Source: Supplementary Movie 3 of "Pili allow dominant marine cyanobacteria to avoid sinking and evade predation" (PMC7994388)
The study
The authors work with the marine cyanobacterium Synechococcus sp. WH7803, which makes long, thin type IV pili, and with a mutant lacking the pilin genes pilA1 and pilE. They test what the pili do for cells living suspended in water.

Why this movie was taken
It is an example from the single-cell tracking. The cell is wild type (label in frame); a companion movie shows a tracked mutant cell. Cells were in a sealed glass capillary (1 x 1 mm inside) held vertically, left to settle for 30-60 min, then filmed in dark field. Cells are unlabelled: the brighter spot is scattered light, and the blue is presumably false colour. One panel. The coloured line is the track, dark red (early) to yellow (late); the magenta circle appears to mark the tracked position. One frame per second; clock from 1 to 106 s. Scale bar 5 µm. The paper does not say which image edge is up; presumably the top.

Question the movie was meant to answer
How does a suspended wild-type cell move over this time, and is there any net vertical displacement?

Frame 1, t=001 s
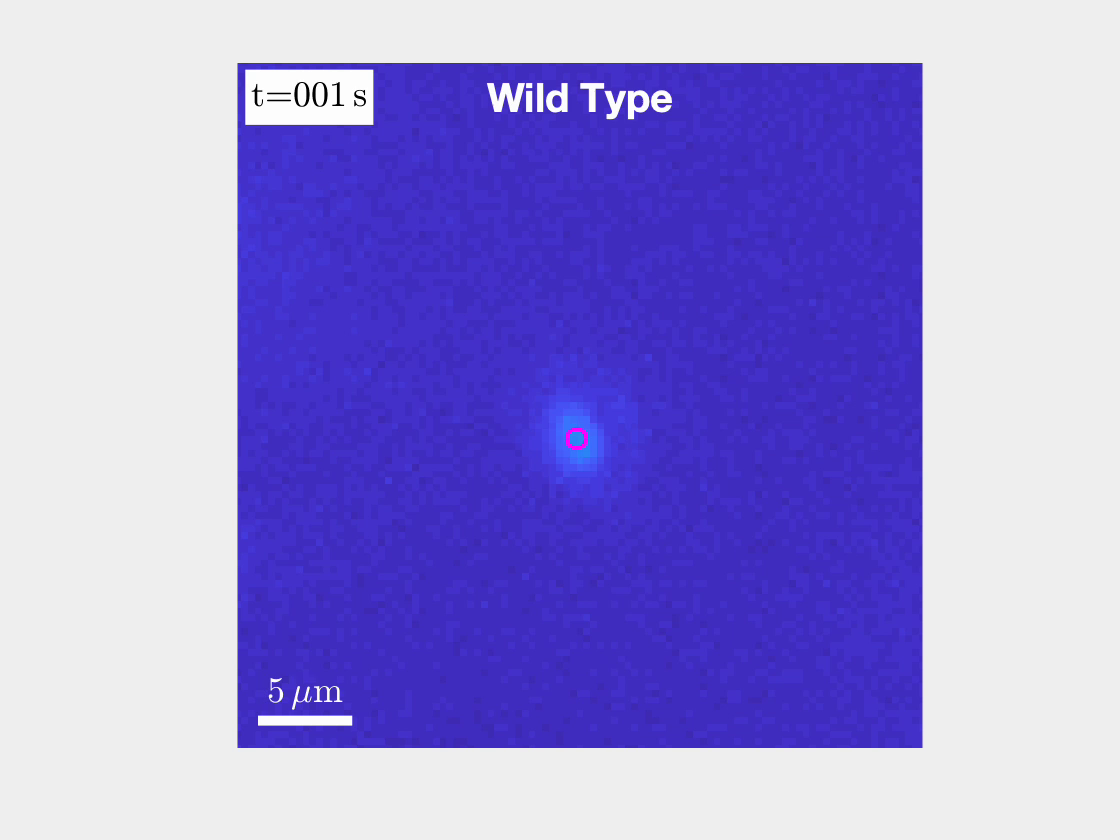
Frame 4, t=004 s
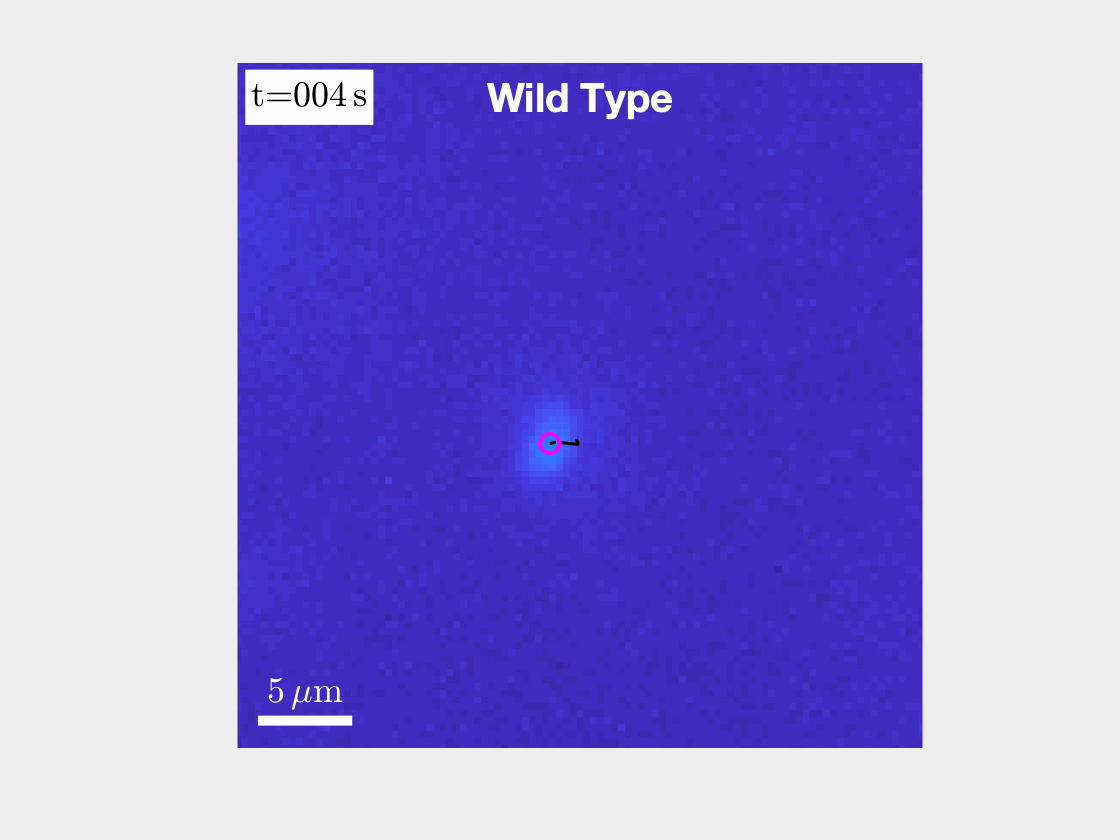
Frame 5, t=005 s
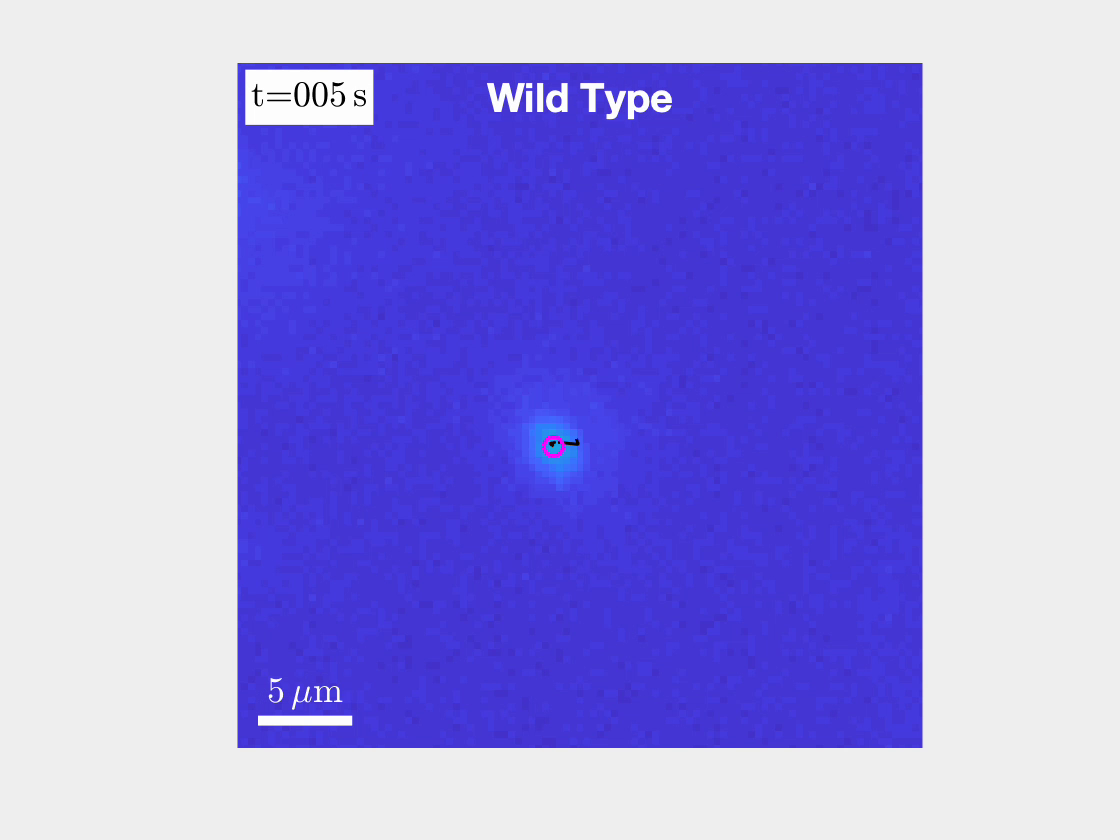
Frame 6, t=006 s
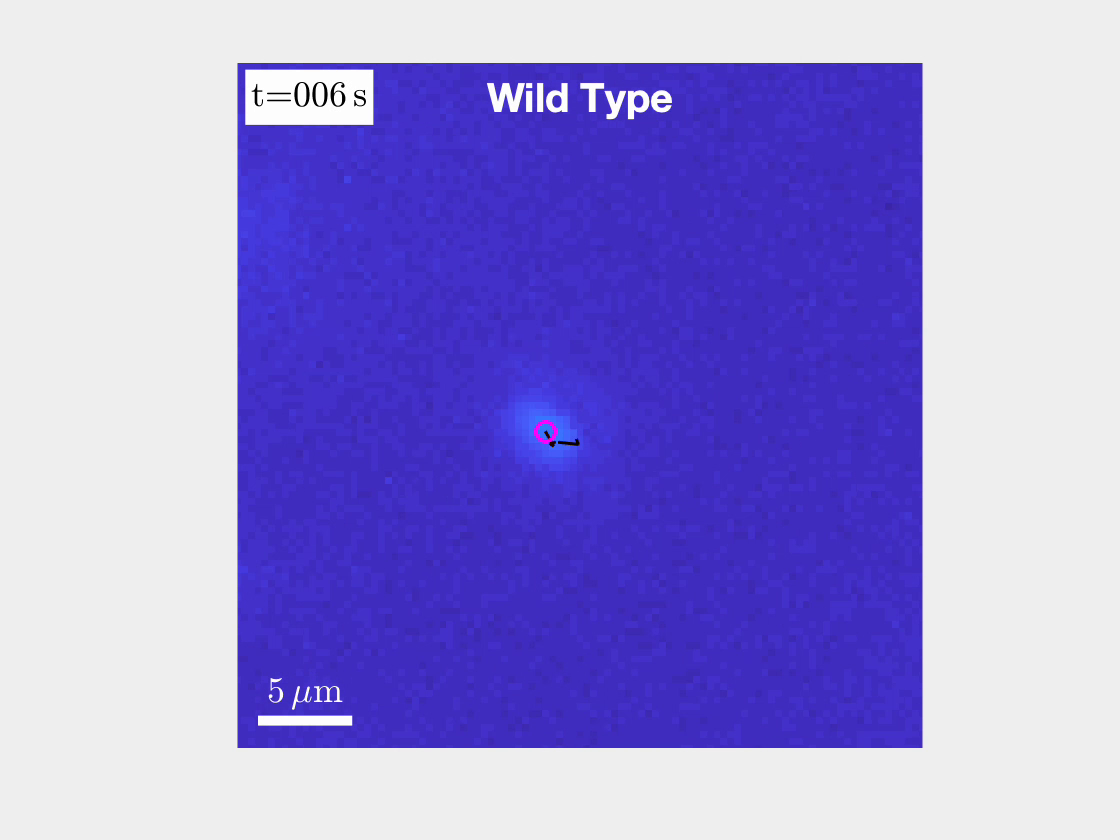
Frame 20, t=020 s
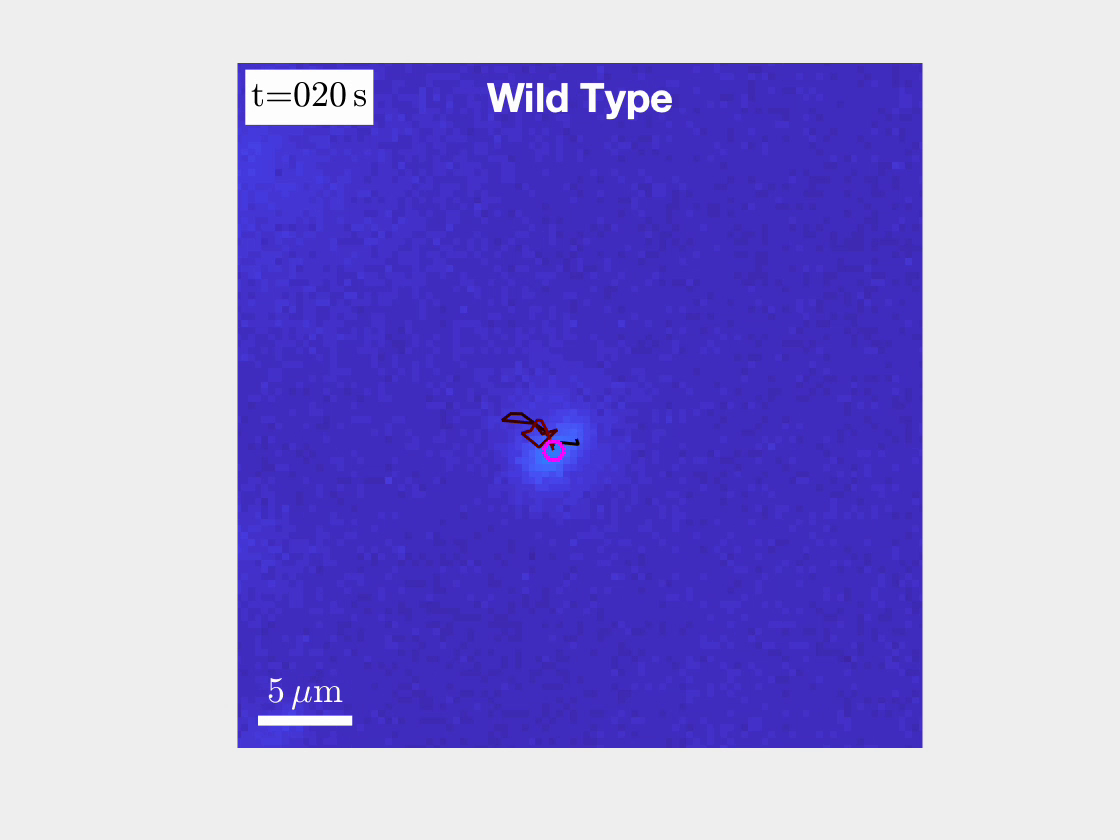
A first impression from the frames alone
The pilus-bearing cell stays at its level without clearly slowed diffusion, so drag on a single cell may not explain its suspension. Frames: the cell reverses repeatedly and ends only about 0.5 µm below its start after 105 s, with per-second steps giving about 0.24 µm²/s. My notes record about 27 µm of fall for the companion mutant. For the wider-field movies they record about 0.25 µm/s mutant drift, about 0.23 µm²/s for wild type and 0.19 for mutant. Established physics: for one body of fixed excess weight, sinking speed and diffusion coefficient both scale as 1/drag, so drag alone that nearly stops sinking should slow diffusion by the same factor. Inference: other causes may contribute, such as bulk flow differing between capillaries, denser, larger or clumped mutant cells, or pili linking wild-type cells into a weak network that bears weight over long distances yet allows micrometre jiggling.

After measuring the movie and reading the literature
Hair-bearing cells diffuse like bare cells
In four movies, marine bacteria that should carry long pili jiggle in water as fast as similar-shaped mutants without pili, so extra drag on each cell cannot by itself explain why only the mutants drift down there; the real cause is untested.

What could not be tested comes first: no tracer beads, no cell density, no proof that the filmed wild-type cells still bore pili, and one field plus one tracked cell per strain. The cause of the drift difference is therefore open. What can be tested is drag.

The paper says pili keep Synechococcus suspended by raising each cell's drag. A body of fixed weight that sinks ten times more slowly because of drag must also diffuse ten times more slowly (established physics). The tracked wild-type cell does not. It ends 0.53 µm below its start after 105 s, with noise-corrected D 0.256 µm²/s; simulation shows a tenfold-slowed cell would be recognised. This single track cannot prove level suspension, since diffusion alone scatters it by 7 µm.

In the wide fields, 251 wild-type tracks drift slightly up (-0.026 µm/s) with D 0.248, and 156 mutant tracks fall at 0.275 with D 0.195. The mutant's lower D goes with long bodies. Among the least elongated (97 against 21 tracks) D is equal (ratio 1.02, CI 0.92-1.13), yet drift differs by 0.29 µm/s. Mutant D falls to 0.10 in the longest bodies, so the measurement detects drag. Drag cannot produce upward motion either. As sole cause in these movies, single-cell drag fails.

What replaces it is inference. Longer bodies descend faster, and a rod model gives overlapping single-cell settling in both strains (0.13 and 0.19 µm/s) with opposite backgrounds. Speed varies across the field and is lower near the mutant's wall (14 tracks). The movies run 2.6-2.8 times faster than the paper's 8.4 mm/day, which would need about 259 kg/m³ excess density, against 92 at the average. Movie 2 contains many bodies over 8 µm (22% of detections against 2.4%), unlike Fig. S4. This suggests flow plus long bodies.

Several measurements count against that. A smooth cross-field profile removes little speed variance, and wild-type speed shows no trend with D. Spot width, a focus effect, predicts wild-type speed as well as elongation does, and the 21 least elongated mutant bodies still fall 0.23 µm/s. Neighbour covariance is weak. A weight difference remains possible. A network is not supported: horizontal diffusion is free to 90 s.

The culture-scale phenotype in Fig. 4a stands; Fig. S6 shows wild type descending too, more slowly. In review the authors gave a tenfold drag bound and left the uplift open; a 2025 review repeats drag. Nine searches found no diffusion test. Beads in each capillary and mixed strains would decide.

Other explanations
1. Single-cell pilus drag (the paper's reading). For: pili must add some drag. Against: D unchanged, upward motion. As sole cause in these movies about 5%; a few per cent extra drag remains possible.
2. Real excess-weight difference (lighter WT or denser mutant single cells). For: 21 least elongated mutant bodies still fall 0.23 µm/s; weak flow signature. Against: density needed is implausibly high; the S3 caption reports identical size and scatter, though that does not measure density. About 25%.
3. Weight-bearing pilus network. For: TEM shows pili between cells; pilin is up to 25% of the exoproteome. Against: horizontal D flat to 90 s, neighbours below 30 µm do not share vertical speed; a small covariance exists at 30-50 µm (0.0017±0.0006). About 10% here; untested in dense undisturbed culture.
4. Pili sheared during syringe loading, so imaged WT cells were bare. Explains normal D; then the drift gap is not attached pili. Cannot be excluded and weakens any claim about piliated cells.
5. Localisation noise: excluded. Stage drift: two wall marks in Movie 2 stay within 0.1 µm while cells fall about 30 µm; not testable in Movie 1.

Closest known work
Nearest opened: PMC7994388 (source): same cells and drift, concludes drag; no diffusion test found. New here: diffusion compared with sinking in its own movies, and the resulting bound on added drag.
PMC12288463 (2025 review, opened): repeats that marine strains use pili to increase drag; no challenge in the passages read.
Not opened, search openings only: PMC10846949, settling-column and video methods disagree on phytoplankton sinking; PMC6700329 and PMC13630569, picocyanobacterial aggregation and export.
Nagar et al. 2017 (quoted in peer review, not opened): S. elongatus loses planktonic state without pili.
Nine searches found no diffusion test of pilus drag.

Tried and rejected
Slow diffusion hidden by localisation noise: rejected by lag dependence and simulation. Network caging: no plateau in horizontal MSD to 90 s. Neighbours moving together: covariance near zero below 30 µm in WT, small and positive at 30-50 µm, and at 100-200 µm in the mutant; displacement correlations below 10 µm have opposite signs in x and y in WT, so were not used. Stage drift: marks static in Movie 2, not testable in Movie 1 (image registration failed on a software error; picked spots were probably slow cells). Whole-field D comparison (0.248 against 0.195) was misleading because mutant bodies are longer; replaced by shape-matched bins. Apparent length replaced by major-minus-minor axis to lessen defocus bias; defocus is not removed (mean minor axis 3.32 µm WT, 2.86 µm mutant in the least elongated bin).

